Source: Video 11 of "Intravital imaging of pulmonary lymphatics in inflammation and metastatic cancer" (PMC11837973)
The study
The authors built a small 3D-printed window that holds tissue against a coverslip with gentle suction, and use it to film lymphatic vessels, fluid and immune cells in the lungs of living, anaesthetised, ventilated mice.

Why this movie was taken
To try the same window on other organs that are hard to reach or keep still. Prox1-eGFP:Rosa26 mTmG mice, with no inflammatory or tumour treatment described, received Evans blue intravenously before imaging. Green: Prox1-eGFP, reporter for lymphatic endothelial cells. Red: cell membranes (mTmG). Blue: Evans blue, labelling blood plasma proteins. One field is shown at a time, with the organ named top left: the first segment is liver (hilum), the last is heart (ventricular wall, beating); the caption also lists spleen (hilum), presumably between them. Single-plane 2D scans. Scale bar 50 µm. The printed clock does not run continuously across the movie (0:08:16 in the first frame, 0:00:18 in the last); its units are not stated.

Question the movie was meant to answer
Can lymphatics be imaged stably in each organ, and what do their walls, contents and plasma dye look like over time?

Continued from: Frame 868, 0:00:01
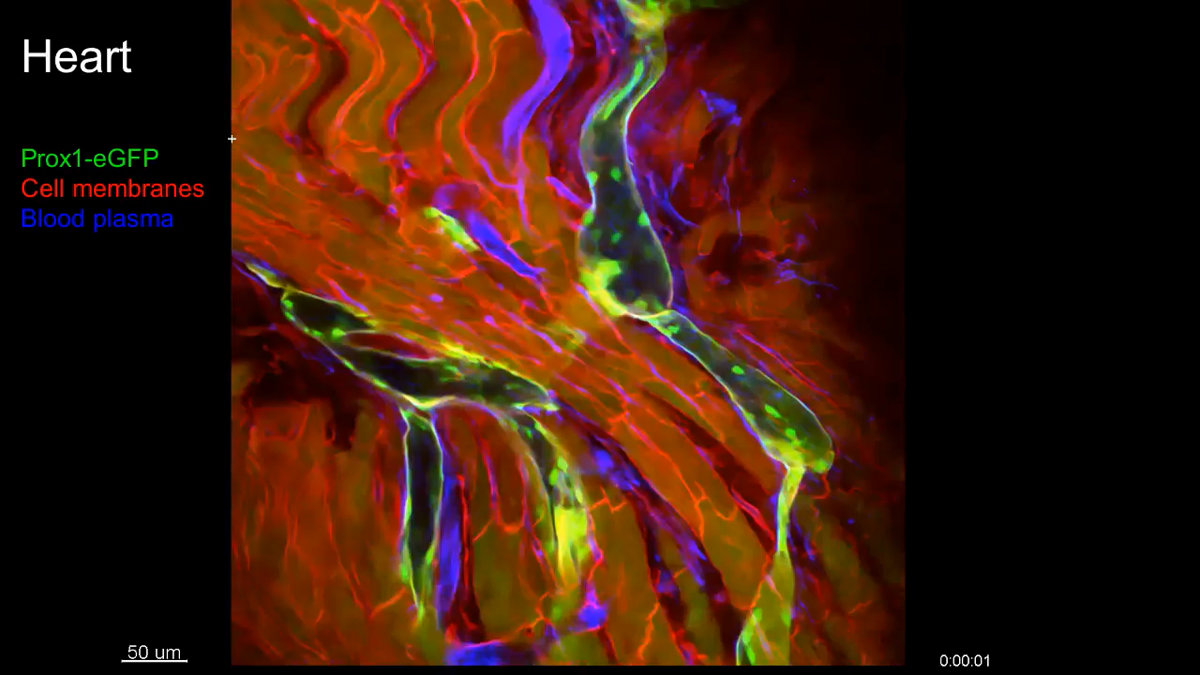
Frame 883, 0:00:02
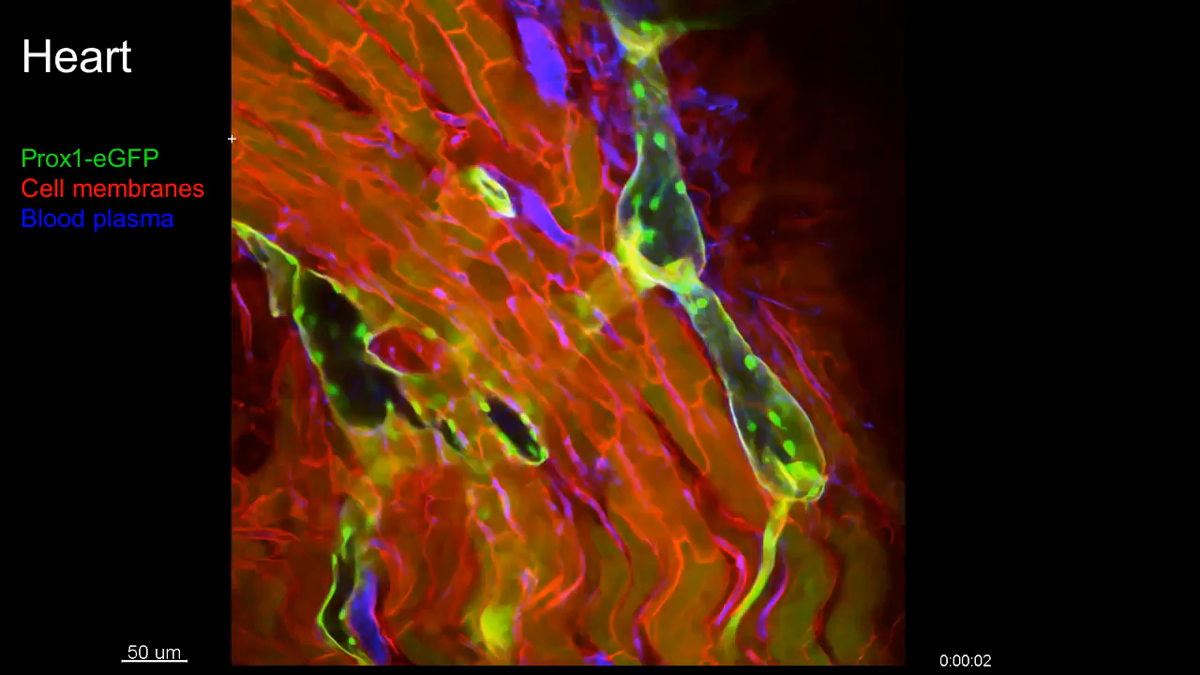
The beating ventricular wall holds one arrangement through most of this interval, swaying slightly and returning, then abruptly takes up another. The valve-like junction of the beaded lymphatic ends about 30 µm from its start, while the segment beyond it rotates and looks wider but hardly changes length. The S-shaped bends vanish from one group of cardiomyocytes and appear in another, strengthening the view that they record motion during scanning. Mouse hearts usually beat several times a second, so successive images probably sample different beats and cannot time one contraction.

The irregular lymphatic goes from about 30 to 55 µm wide as its tissue island rounds up. Its two branches leave their visible junctions, and a separate oval lumen appears. One branch shifts together with its neighbouring plasma-filled vessel, so a new section of a displaced network explains this better than vessel dilation alone. Prox1-rich partitions at the branch mouths, possibly valves or wall folds, leave open continuity unproven. Muscle squeezing remains plausible, but dark, cell-free lumens show no resulting flow.

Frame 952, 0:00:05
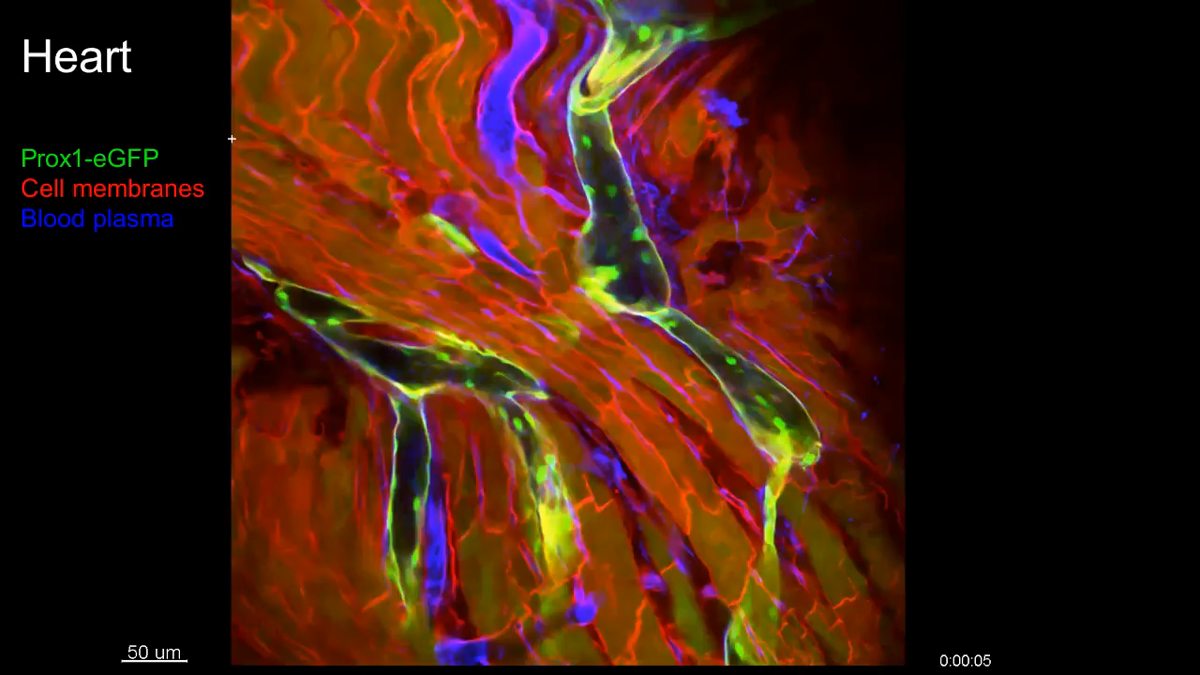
The ventricular wall keeps cycling between two recurring arrangements, and some single scans catch both. The S-shaped bend in cardiomyocytes and vessels crosses the tissue in different places: the tissue scanned before it shows the irregular lymphatic broad with a rounded island, while the tissue scanned after it shows the lymphatic flattened with its branches attached. The bend therefore probably records the heart's rapid shift between phases. Further after it, the branches swing from oblique to nearly parallel, suggesting continued movement.

The irregular lymphatic goes from about 55 to 30 µm wide, re-expands and flattens again, so the widening reported earlier was reversible. Its island and neighbouring cardiomyocytes flatten with it, which fits muscular squeezing, although the section also changes. The branches return in the same places, supporting a connected network, but Prox1-rich walls still cross the left branch's mouth.

The beaded vessel keeps its narrow central junction, and a second Prox1-rich fold, probably a valve, appears at its upper end. Weak dye and empty lumens still reveal no lymph displacement.

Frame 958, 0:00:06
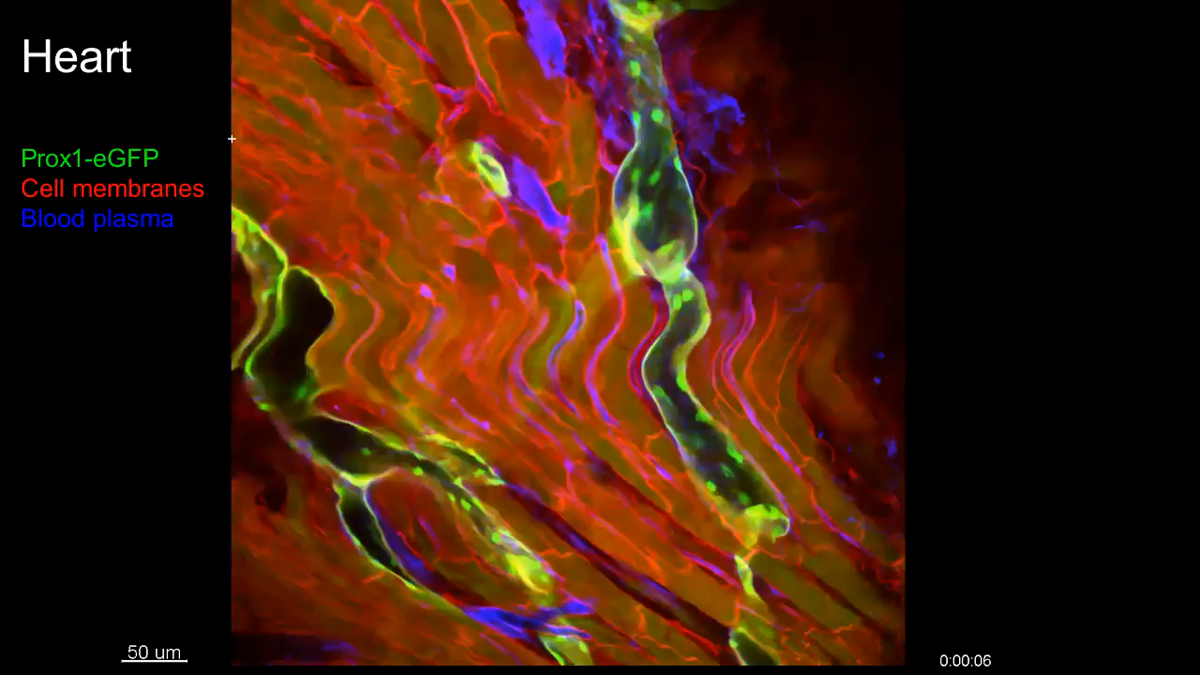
The beating ventricular wall is again caught changing phase within a single scan. The bend now runs through the irregular lymphatic, the cardiomyocytes, their capillaries and the beaded lymphatic together, at the same level of the scan. Tissues of such different stiffness would hardly buckle in register, so this strengthens the case for rapid wall motion during scanning. The beaded vessel's kink is therefore probably not a contraction of its own wall.

The beaded vessel's segment above the central junction changes from a skewed funnel to a symmetrical bulb, still roughly 60–65 µm across, with a Prox1-rich cup at its neck. That shape fits a valve beside its sinus, but the section has rotated, so leaflet opening or closing cannot be read. A small Prox1-lined profile beside a plasma-filled vessel changes from a sliver to a ring around a lumen, probably a lymphatic cut at a new angle.

The irregular vessel's right branch now appears to continue from the main lumen, supporting the network; the left branch's mouth remains walled. Evans blue stays weak in lymph, and flow remains unresolved.

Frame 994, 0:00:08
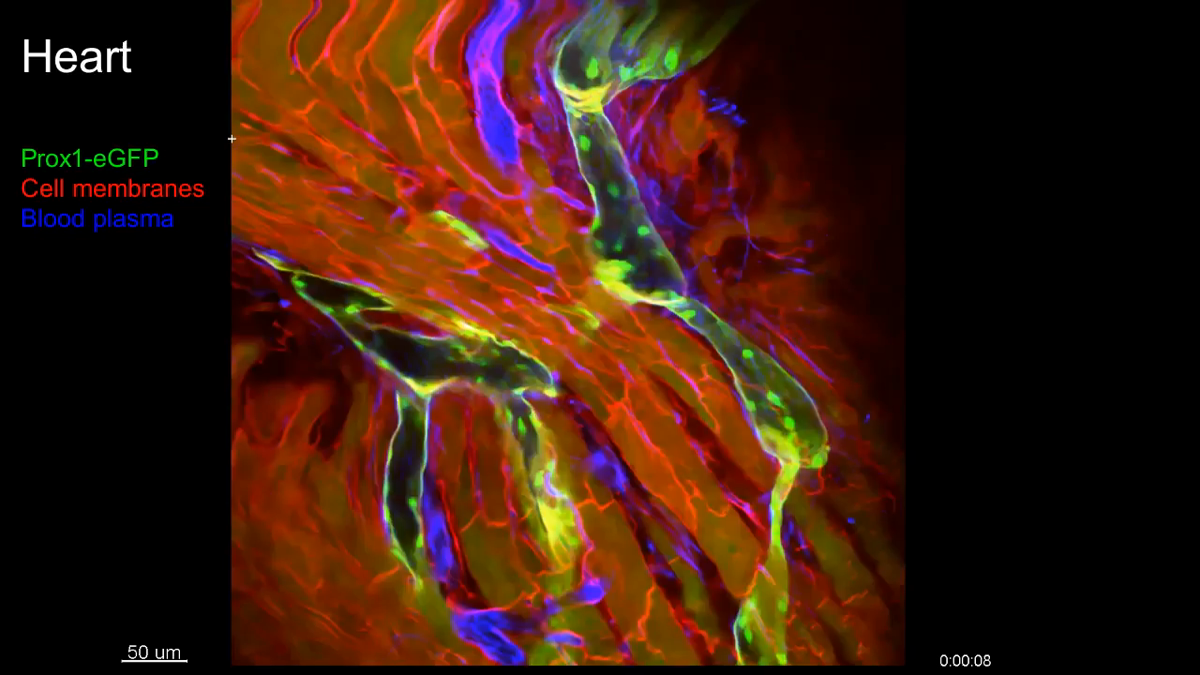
The ventricular wall appears to hold the arrangement with the irregular lymphatic broad and its tissue island rounded, but this hold is interrupted: midway, the bend crosses the lymphatic itself, and the tissue scanned after it is already in the flattened arrangement. The wall then looks broad again before the final flattened image. No image shows more than one bend, so each scan covers less than one beat. The apparent hold therefore reflects images that happen to sample this part of the wall late after the bend, and does not show which state is relaxed.

The irregular lymphatic's "separate" oval lumen is probably its own far end: its pointed tip lies beside the same plasma-filled cleft as the main lumen's tip after flattening, with nucleus-studded Prox1 wall between them suggesting a grazing section. The right branch's apparent continuity is less secure than I said, because Prox1-positive wall now separates both branch mouths from the main lumen.

The beaded vessel's bulb becomes a straighter tube about 45 µm wide, while a wide segment appears beyond its upper fold. This supports a valve between segments, but the changed section prevents reading its opening. Lymph remains weakly dyed, with no trackable flow.

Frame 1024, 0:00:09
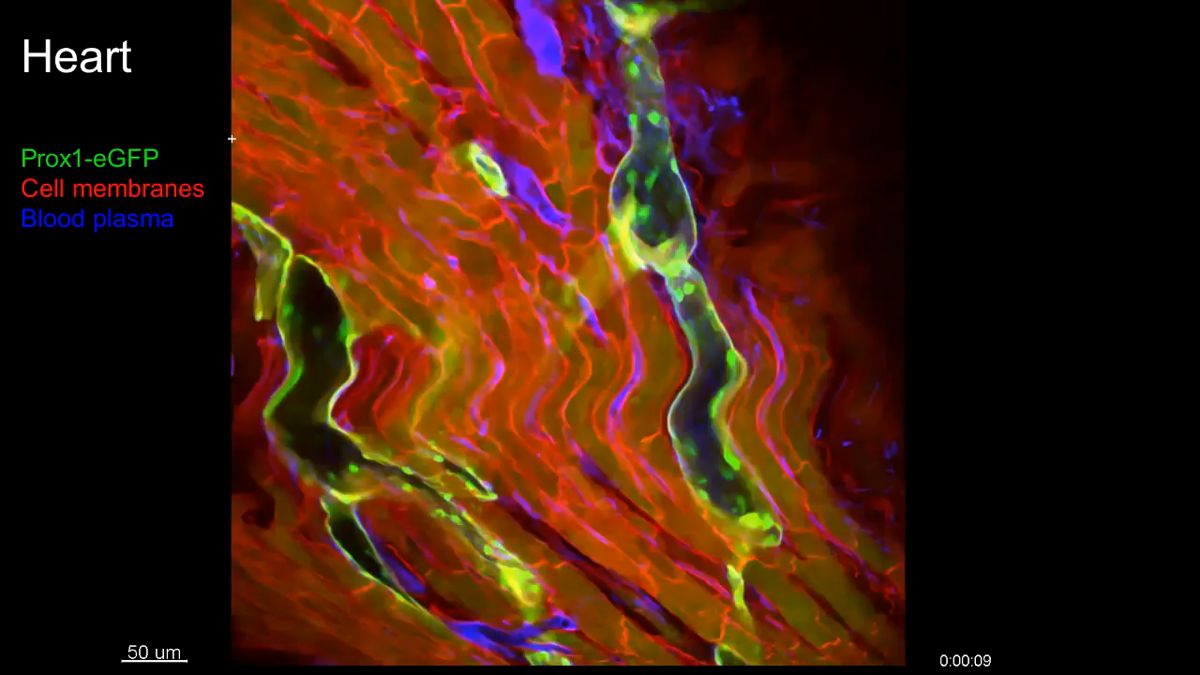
The ventricular wall again swings between its two arrangements, and the bend's place now helps order images from different beats, if it marks the same rapid phase each time. Where the bend crosses the irregular lymphatic, the lumen is about 50 µm wide beside a rounded island. With the bend just ahead of it, the vessel is intermediate and its branches oblique; with the bend farther ahead, lumen and island are thinnest and the branches nearly parallel. This graded flattening strengthens the case for progressive muscular compression, although the section shifts too.

The oval lumen appears and then rejoins the main vessel through a tapering, nucleus-lined tip, supporting its identity as the far end. The main lumen also tapers toward the right branch, making continuity plausible again; Prox1-rich wall still closes the left branch's mouth.

The beaded vessel regains its roughly 60 µm bulb and Prox1-rich cup, so its straightening was reversible. Valve opening and lymph flow remain unresolved.

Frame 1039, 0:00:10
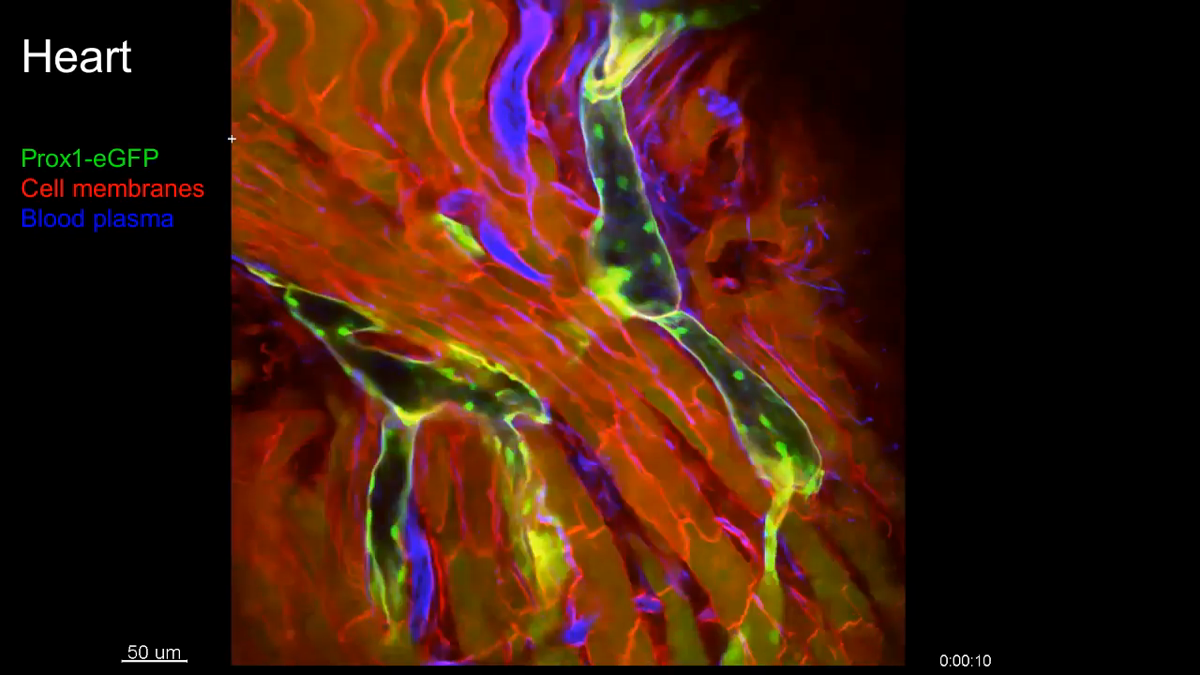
The ventricular wall again seems to pass from the arrangement with a broad lymphatic to the flattened one, but the images probably run backward through the beat. First the irregular lymphatic is broad with a rounded island and no bend near it; then the island is thinner while the lumen's far end is wide and studded with endothelial nuclei; finally both lie narrow, with the bend just ahead. If the bend marks the same rapid phase each time, the narrow state comes soonest after it and the broad state last. The real order is then rapid narrowing followed by recovery, with the lumen's far end re-widening before the island rounds up. This still fits muscle squeezing, though the section shifts too. The oval lumen merges into this far end, further supporting its identity.

The branches are already steep while the vessel is broad, so their oblique tilt is a passing swing of the wall and does not grade compression. A curved Prox1-positive fold now lies by the right branch's mouth, possibly a leaflet, leaving continuity open.

The beaded lymphatic keeps about 150–170 µm between its two Prox1-rich folds while shifting by tens of µm, arguing against lengthwise contraction. Its upper fold now looks funnel-shaped, as valve leaflets would, but a grazed wall could look the same, and empty lumens still show no flow direction.

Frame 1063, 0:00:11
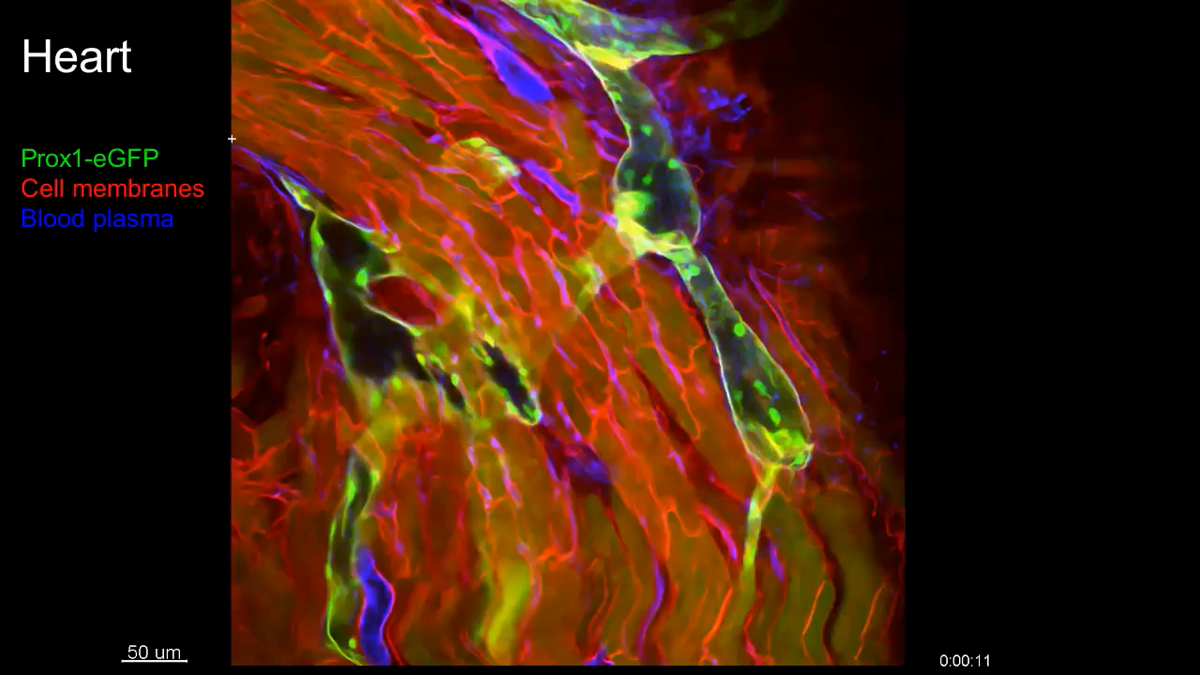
The ventricular wall now makes the reverse switch, from the flattened arrangement back to the broad one. Successive images show the tissue island thickening gradually, and the bend has left the field ahead of the vessel, so they probably sample progressively later moments after the bend, from different beats. The apparent hold therefore says little about how long either state lasts.

Before the bend crosses the vessel, the irregular lymphatic's island begins to round and nucleus-studded Prox1 wall appears across its lumen, cutting off the far end. The broad state then shows that end as the oval lumen, with a thin sliver of lumen between. This confirms one vessel sectioned in pieces, so a shifting optical plane contributes to the apparent re-expansion alongside any release from muscle squeezing. Hazy Prox1 signal still bridges to the left branch, suggesting connection out of plane.

The beaded vessel's upper neck shows Prox1-rich bands across it, with a wide, weakly dyed segment beyond, supporting a valve. Lymph flow remains unresolved.

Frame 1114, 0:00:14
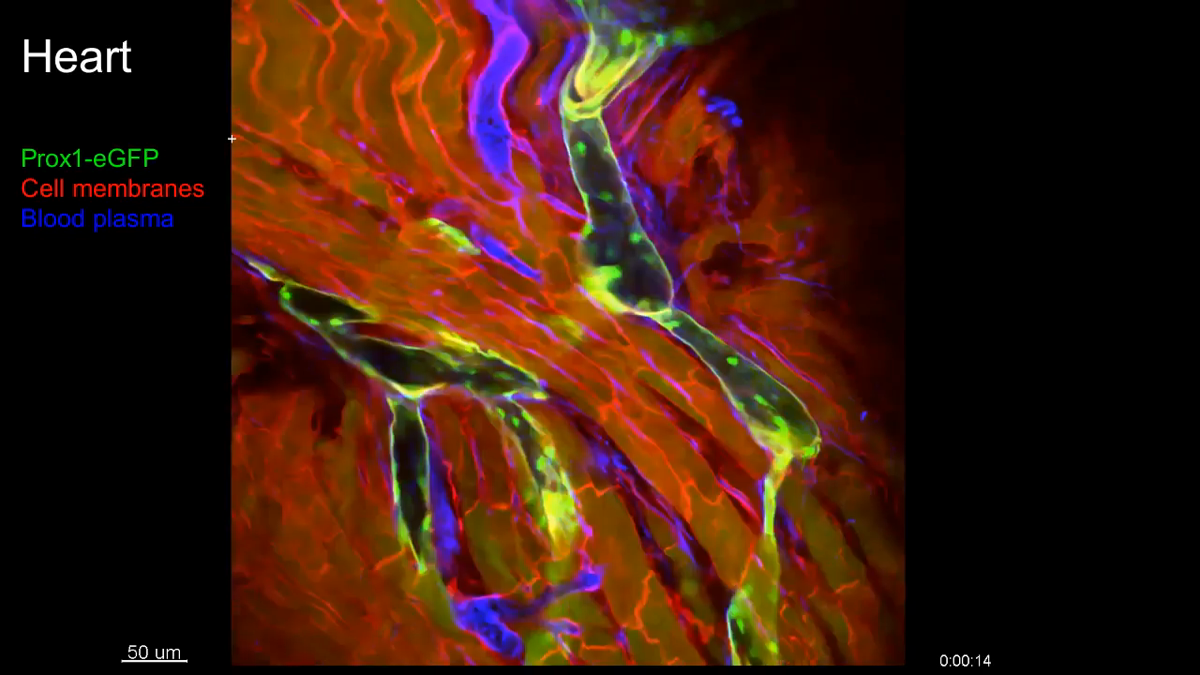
The ventricular wall is caught at many phases of its beat over this interval, swinging between the broad and flattened arrangements more than once before ending flattened. The bend crosses the irregular lymphatic once, lies just ahead of it in several consecutive images, and is absent in others. The intermediate states therefore come from different beats, and their order here is not the order of one contraction. In some the irregular lymphatic's far end has rejoined a still-wide lumen, so the pieces seen at 0:00:11 were the section of one lumen; in others the tissue island is a sliver and the lumen about 30 µm wide, which fits muscular squeezing plus a shifting plane. One image with the bend similarly far ahead still had a wider lumen, so the ordering I proposed at 0:00:09 is only approximate. Prox1-rich wall still crosses the left branch's mouth.

The beaded lymphatic now shows nested, curved Prox1-rich bands rising from its upper neck into the wide segment beyond, the best evidence yet for paired valve leaflets. The central cup briefly showed the same orientation. Because leaflets extend downstream from their base (PMC10915029), lymph probably runs toward that wide segment. Below its lower fold, a thin Prox1-lined stretch leads to another lumen, suggesting a feeding branch. Actual flow remains unseen.

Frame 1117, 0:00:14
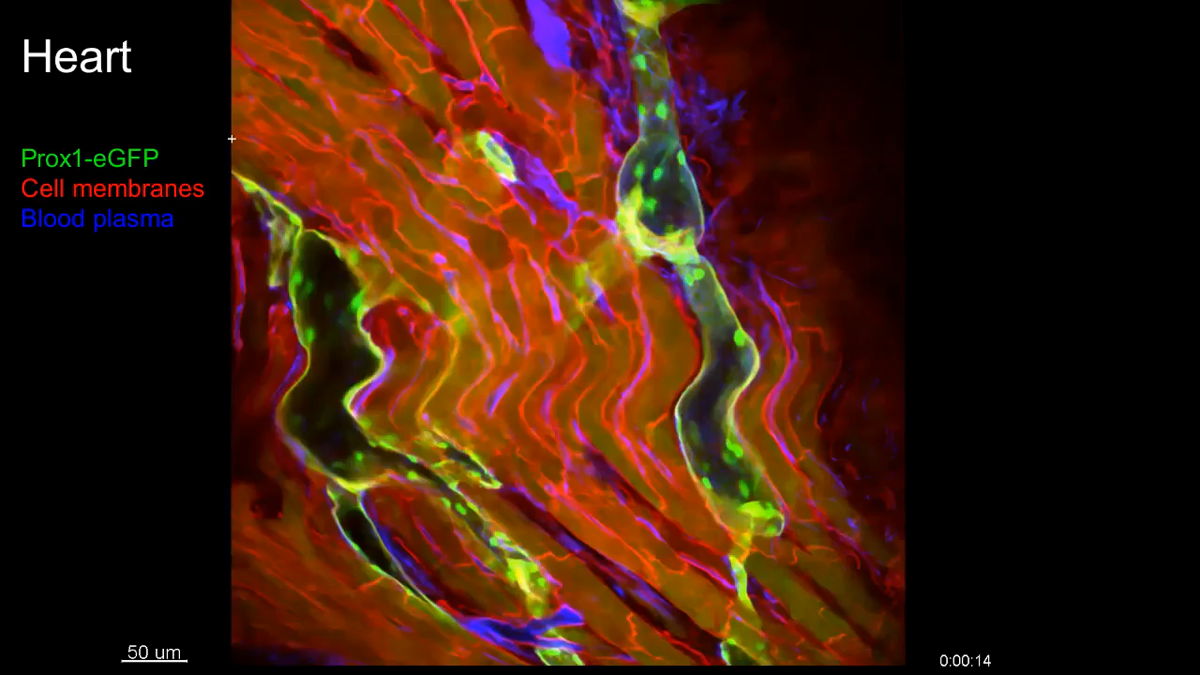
The beating ventricular wall swings from its flattened arrangement back to the broad one within a single clock count, and the bend now crosses the irregular lymphatic, the cardiomyocytes and the beaded lymphatic at the same level. The irregular vessel's lumen goes from about 30 to 50–60 µm wide, and its tissue island goes from a sliver to a rounded mass. That fits release from muscle squeezing, with scan distortion and a new section adding to it.

The right branch now shares a lumen with the main vessel: dark, cell-free lymph space tapers into it between nucleus-studded walls, the clearest support so far for an open connection. The vessel's far end appears as a small separate profile alongside, and Prox1-rich wall still crosses the left branch's mouth.

The beaded lymphatic's segment between central and lower folds lengthens from about 155 to 210 µm where the bend crosses it, probably stretched by wall motion during scanning. Fold spacing is therefore weaker evidence against lengthwise contraction than I suggested at 0:00:10. Lymph flow remains unresolved.

